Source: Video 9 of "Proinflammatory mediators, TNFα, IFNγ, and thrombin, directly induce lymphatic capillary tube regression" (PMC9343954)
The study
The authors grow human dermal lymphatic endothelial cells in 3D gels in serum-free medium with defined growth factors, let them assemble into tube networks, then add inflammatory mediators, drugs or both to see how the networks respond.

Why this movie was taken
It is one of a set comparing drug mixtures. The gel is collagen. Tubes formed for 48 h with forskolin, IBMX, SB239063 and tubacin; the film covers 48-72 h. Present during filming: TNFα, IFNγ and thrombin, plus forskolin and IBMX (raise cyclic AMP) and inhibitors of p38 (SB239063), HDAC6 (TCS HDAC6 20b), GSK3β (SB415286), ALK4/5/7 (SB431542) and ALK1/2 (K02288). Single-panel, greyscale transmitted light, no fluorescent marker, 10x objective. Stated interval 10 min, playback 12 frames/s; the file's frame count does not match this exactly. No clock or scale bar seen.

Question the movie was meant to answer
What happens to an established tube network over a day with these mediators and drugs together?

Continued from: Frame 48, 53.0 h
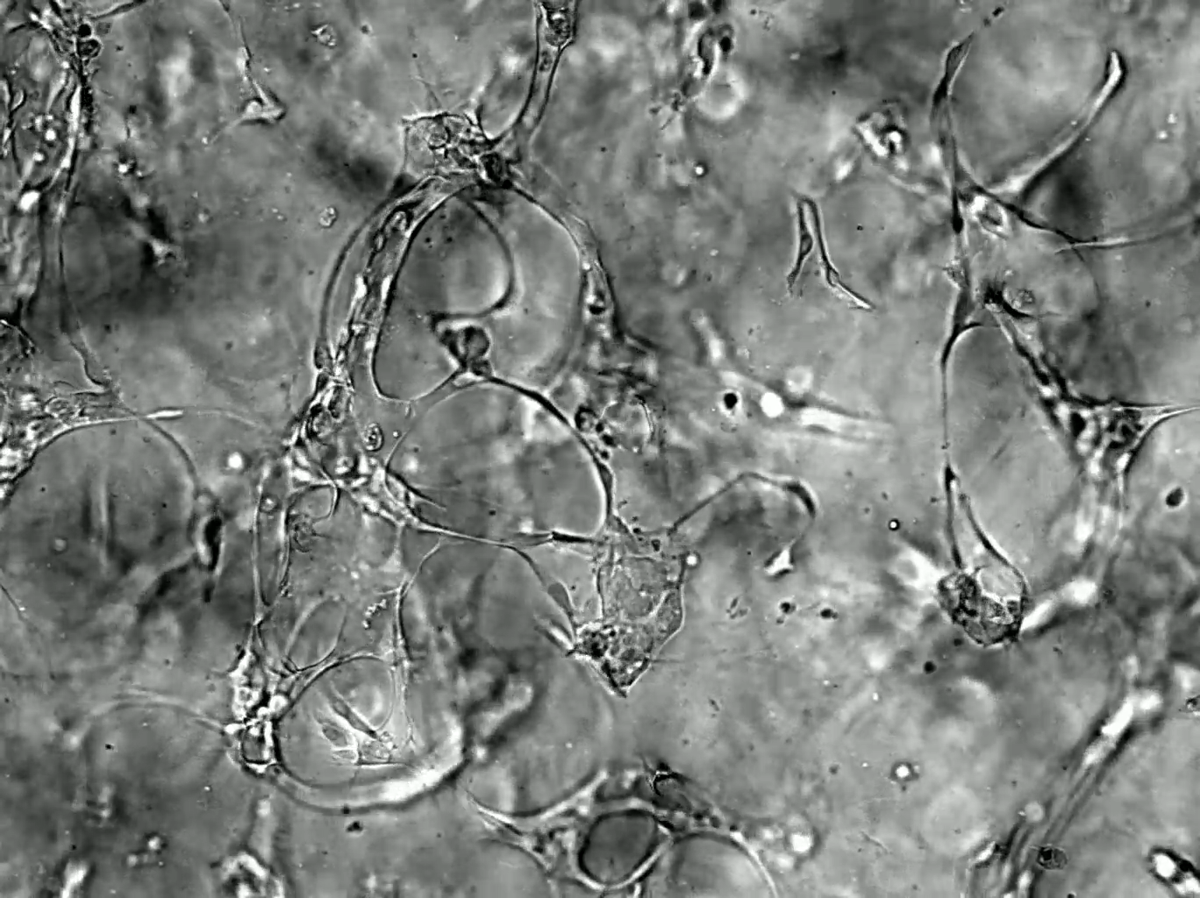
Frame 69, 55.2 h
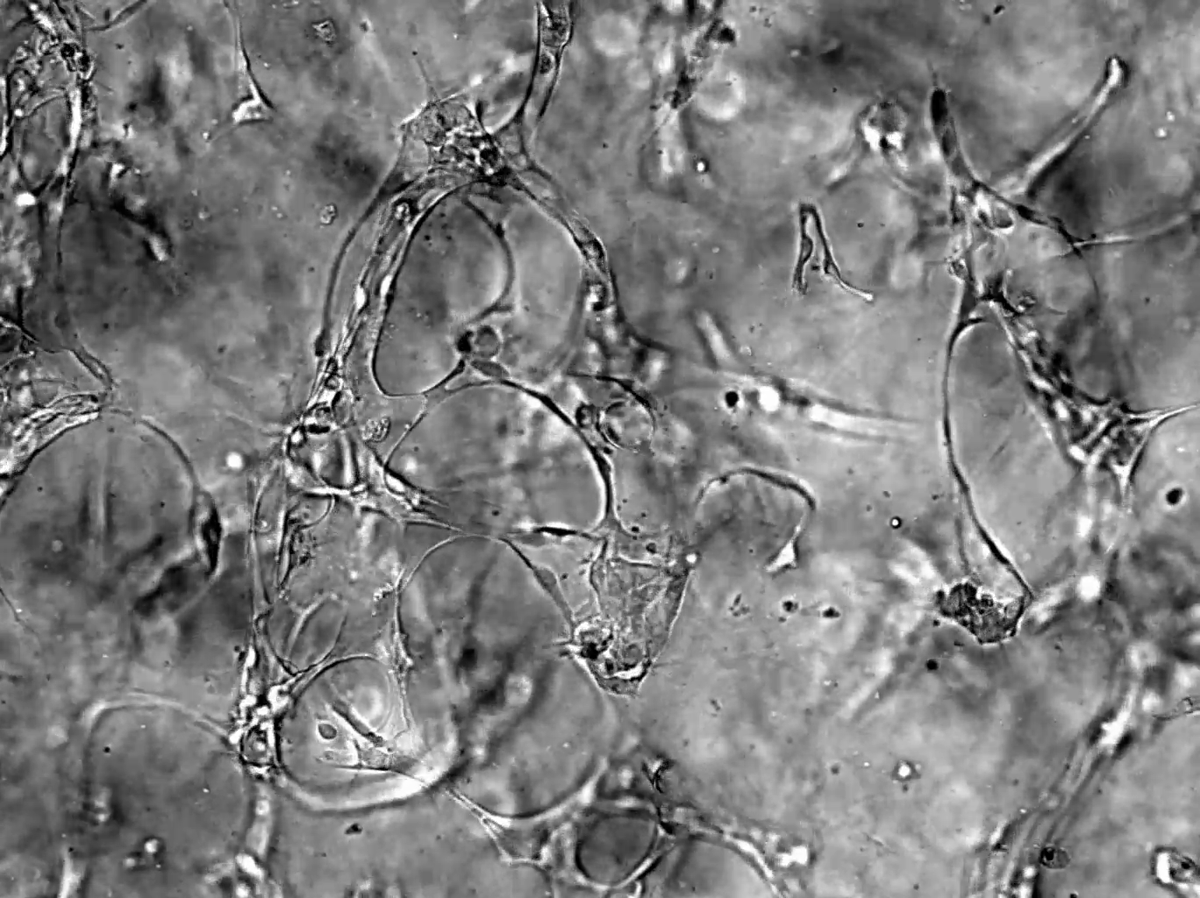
The endothelial cells keep giving up anchors while the large tubes hold, and the right-hand knot is now losing its internal spaces. Its clear space closes by about 54.1 h, leaving a dark, granular, spiky-edged mass. One of its two suspending strands then thins, while the other merges into a single smooth line with the cord above, so tension has probably shifted to that strand. Vacuole or lumen collapse with contraction would explain this; injury is now more plausible in this knot, but death is not shown.

At upper right, the cord's tapered tip shortens to a dark blunt end between 53.7 and 54.1 h, another release that then stabilises. The arc's thread to the central mass also becomes indistinct, either detached or out of focus.

The central mass remains a creased sheet with refractile bodies at its lower end, so the earlier partial respreading has not progressed to rebuilding tubes. The main arch and lower ring persist, keeping the regression patchy.

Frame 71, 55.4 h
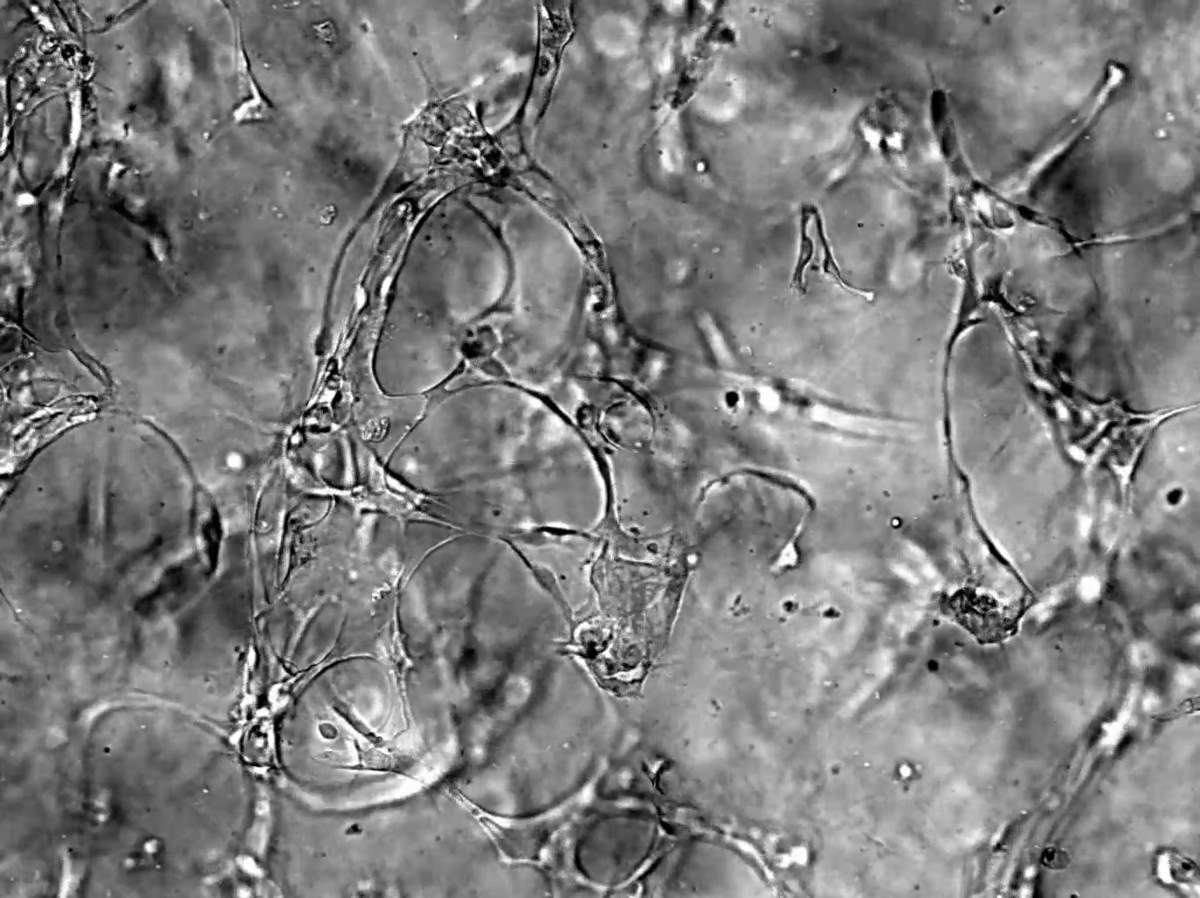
A small dark body is forming on the flank of the rounded compartment at the junction between the arch's two large spaces, while the compartment and the surrounding tube walls hold. At 55.2 h it is a dark patch beside the clear ring; by 55.4 h it is larger and angular with short processes. The ring next to it is slightly smaller but still closed, so the compartment has not emptied.

A bleb, a contracted cell process or a fragment being pinched off would fit, perhaps driven by cortical actomyosin. A dying cell can shed such bodies, but so can a living cell under tension, so this does not establish death. The neighbouring walls barely shift, which suggests that little of the network's load runs through this spot. The right-hand knot, main arch, lower ring and central sheet are otherwise unchanged, so whatever regression continues here is local.

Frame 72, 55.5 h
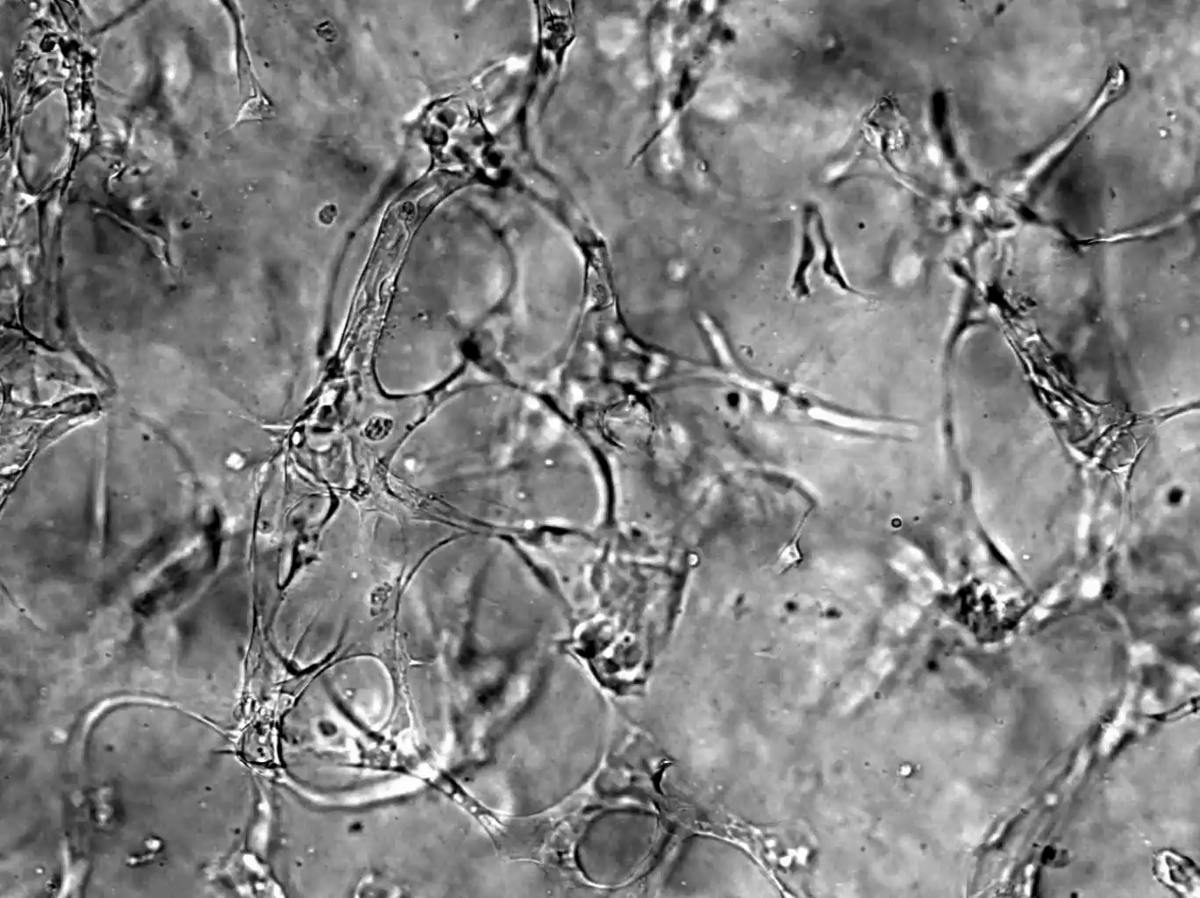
The endothelial network keeps its layout and anchors over this step. The whole field refocuses to a slightly different depth, so the sharper walls, the fading of the isolated arc and the coarser look of the central sheet and right-hand knot should not be read as remodelling.

The new plane does show more of the tissue's structure. The arch's left limb appears as two smooth, parallel walls enclosing finely granular material and a rounded body, perhaps a nucleus or vacuole. This limb is therefore probably still a tube, or at least a broad cell-lined cord, and its junctions and matrix adhesions evidently still hold along that length.

At the arch's inner junction the dark body is prominent at this depth and the ring beside it only faint, so whether the compartment has changed cannot be judged here. Granular oval bodies lying apart from the walls could be rounded cells or dead remnants, but they were already present and add no evidence of new death.

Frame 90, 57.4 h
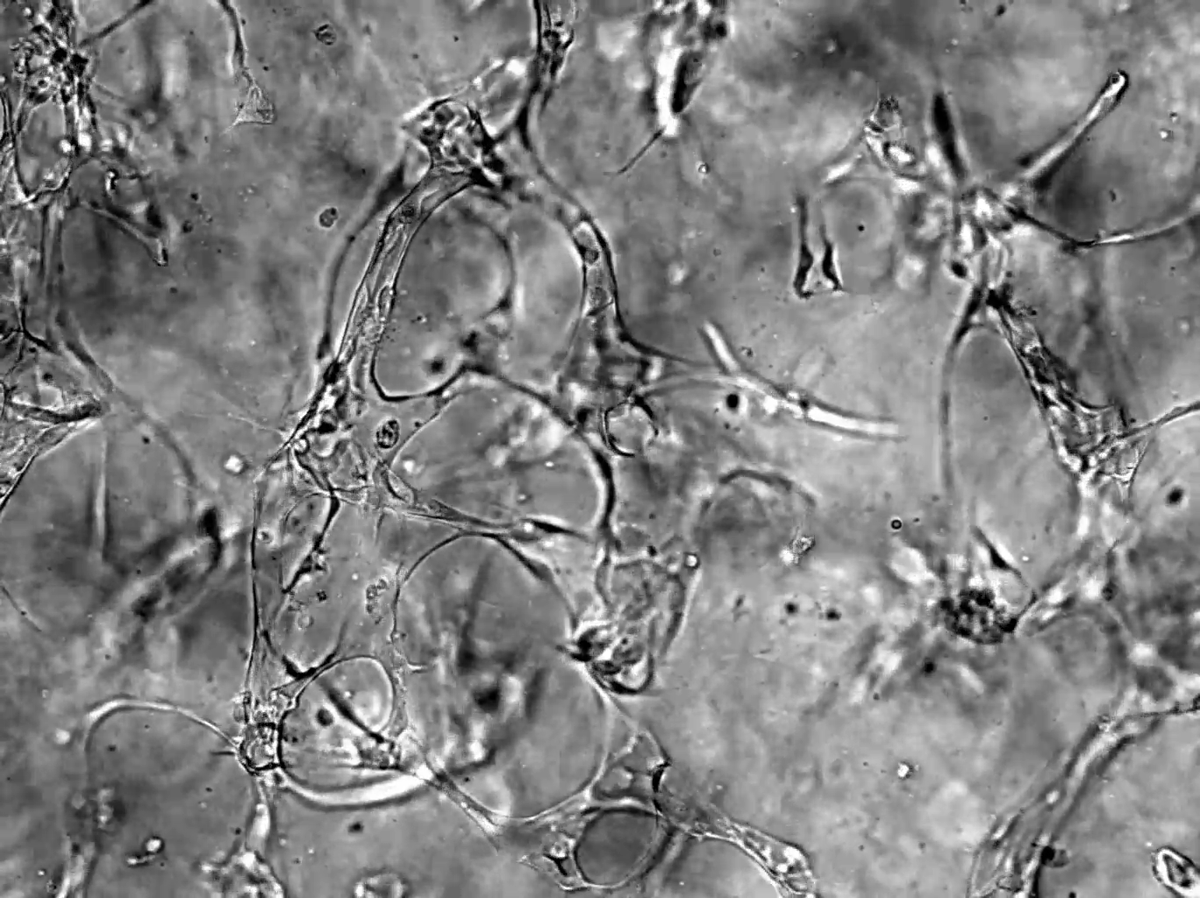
The endothelial cells give up several small attachments while the large tubes hold. The two-legged cell draws its long right foot fully in, so its feet come to lie together beneath it. The isolated arc loses the fine thread to its foot, which turns small and granular, perhaps a dying fragment. At the arch's inner junction, the dark body separates between about 56.0 and 56.7 h and comes to lie alone inside the arch's space, as a shed bleb or cell fragment would.

Above the right-hand knot, the suspending strand grows indistinct by about 56.5 h, leaving a dark pointed stub. The cord above it has been blurred since the refocus at 55.5 h, so the strand may be leaving this plane and rupture is not established. The knot becomes rounder but hardly moves, so adhesion to collagen and its link to the neighbouring tube must also hold it; my description of it as hanging overstated the cord's role.

These losses fit weak, continuing actomyosin contraction with local release of adhesion. The main arch and lower ring persist.

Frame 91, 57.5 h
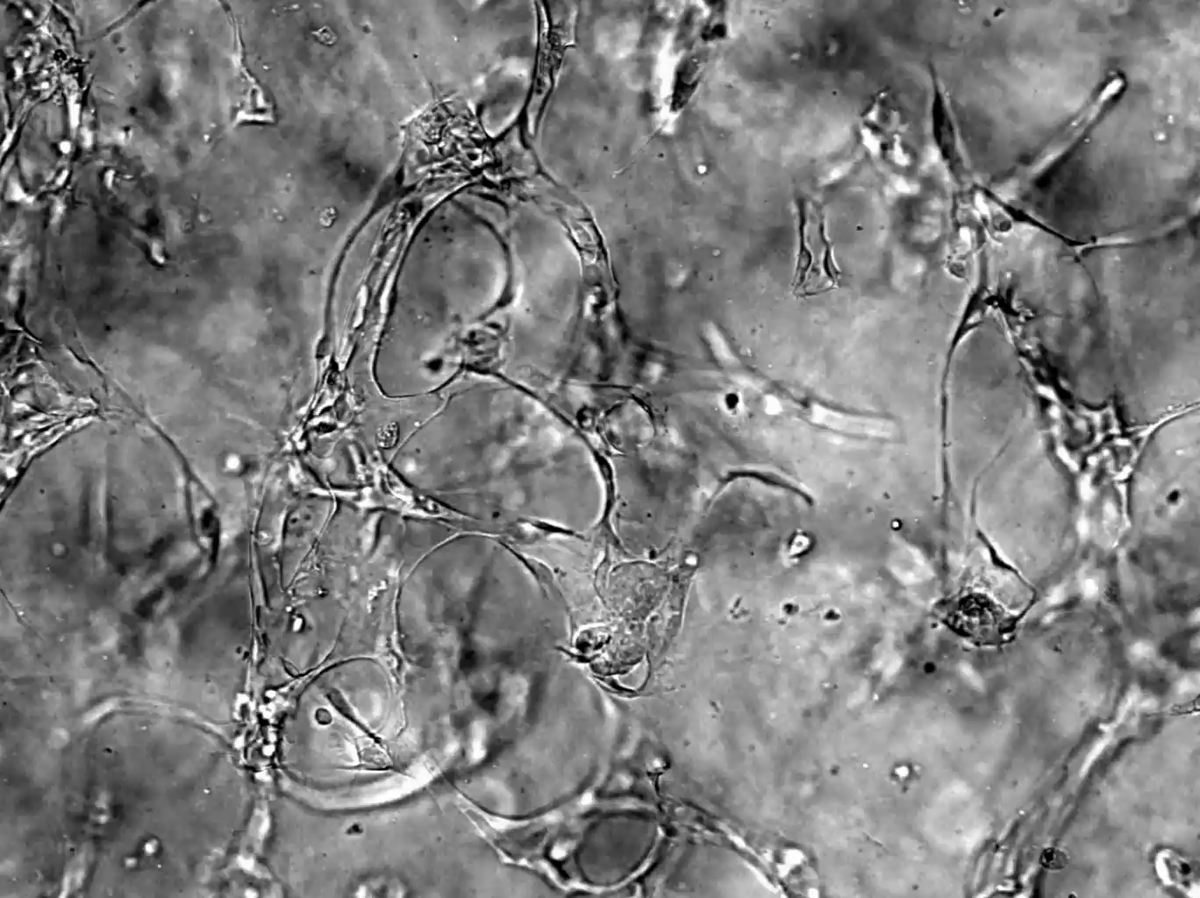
The endothelial network does not visibly remodel in this step. The whole field refocuses, so walls that sharpen or fade together should not be read as growth or loss, but the new depth clarifies how the right-hand knot is held. Its long left strand can be followed almost down to the knot, and a fine, curved process rises from the pointed stub toward the right-hand tube. Cell processes therefore still share the load, which explains why the knot hardly moved.

At the arch's inner junction, a rounded granular body sits on the wall, and the small dark body lies clearly apart from it. A cell or compartment evidently remained there after the fragment was shed.

The central cells still form a thin, granular sheet, now seen to carry a fine sideways process at its lower edge, and the arch and lower ring hold. The arc's foot remains a separate compact body, so that detachment still looks plausible.

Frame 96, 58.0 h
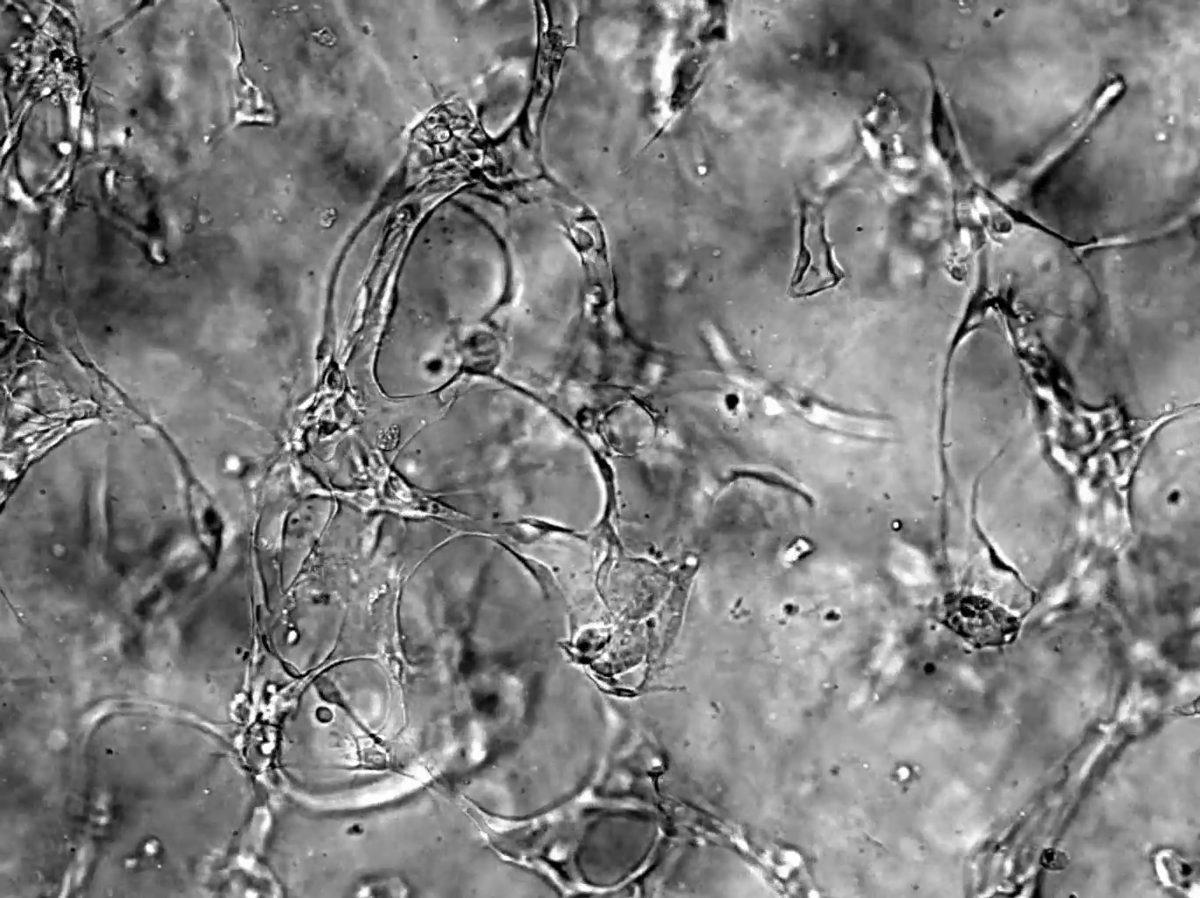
The endothelial cells are making small local shape changes while the network's main anchors hold. The right-hand knot flattens into a smaller, angular granular body, and the open loop between it and the pointed stub becomes less distinct, so contraction or loss of a thin membrane there is probably continuing. The long left strand and the fine curved process above the stub stay visible throughout, so the knot keeps its upward ties.

The central sheet's lower tip loses its rounded, clear edge and becomes more creased, as if a vacuole or bleb were emptying. At the arch's inner junction, by contrast, the granular body gains a smoother, rounder outline while the shed dark body stays apart from it. That would fit swelling or cell rounding, but a slight focus shift could also sharpen it.

The two-legged cell's feet look joined by a firmer edge, perhaps a tensed cortex or membrane. With the arch and lower ring intact, neither rebuilding nor general death is evident.

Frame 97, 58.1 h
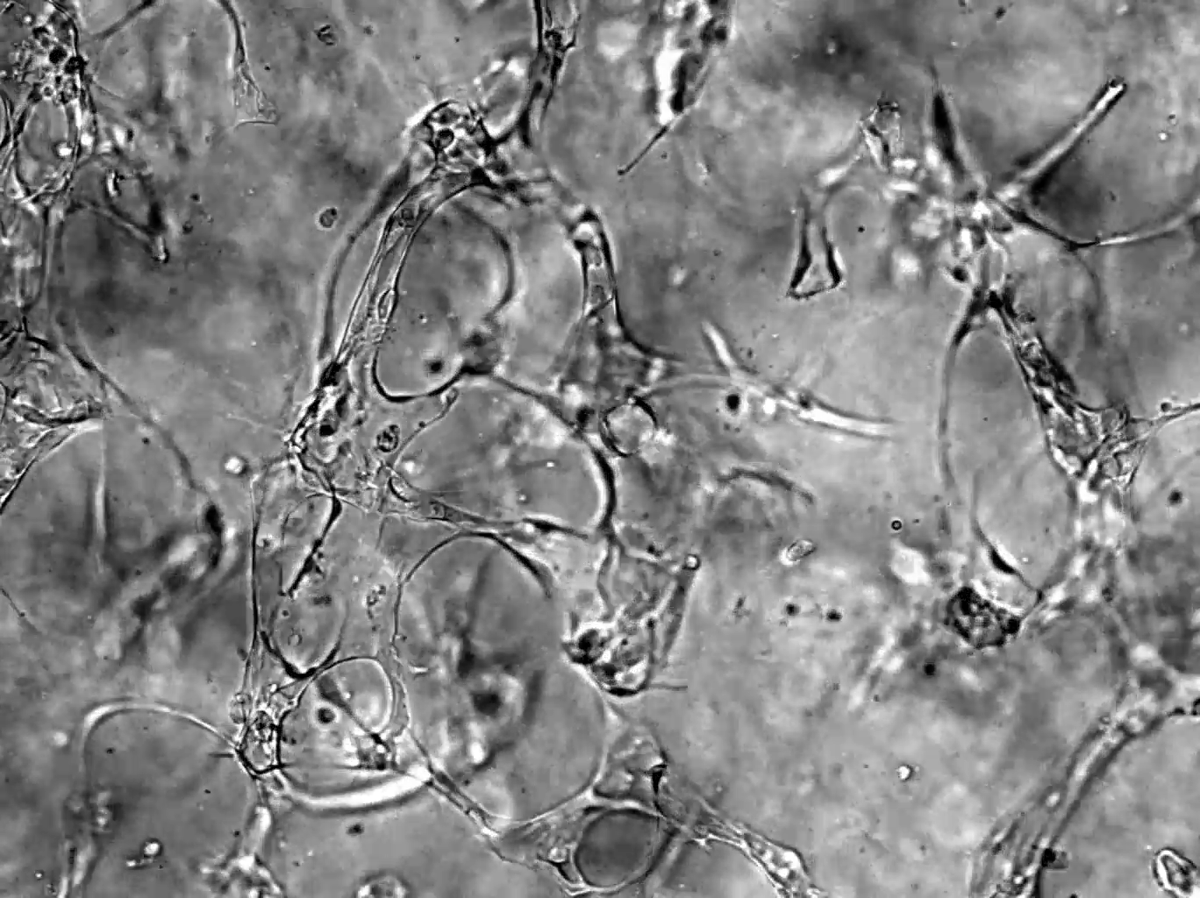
The endothelial network keeps its layout, and most of what differs here comes from a whole-field shift in focal depth, so the fading of the central sheet's upper part and the darker, more compact look of the right-hand knot do not establish contraction.

The depth returns close to that of 55.5-57.4 h. A fine curved process runs from the small ring beside the arch's right limb toward the pale cord farther right, as it faintly did then, so these cells are probably still linked through gel out of the sharpest plane.

At the arch's inner junction the rounded body again looks dark and indistinct at this depth, while the shed body beside it keeps its position. The same body looked round and clear only minutes earlier, so its changes of outline with depth should not be read as swelling or emptying.

The arch and lower ring persist, and no new rupture or death is evident.

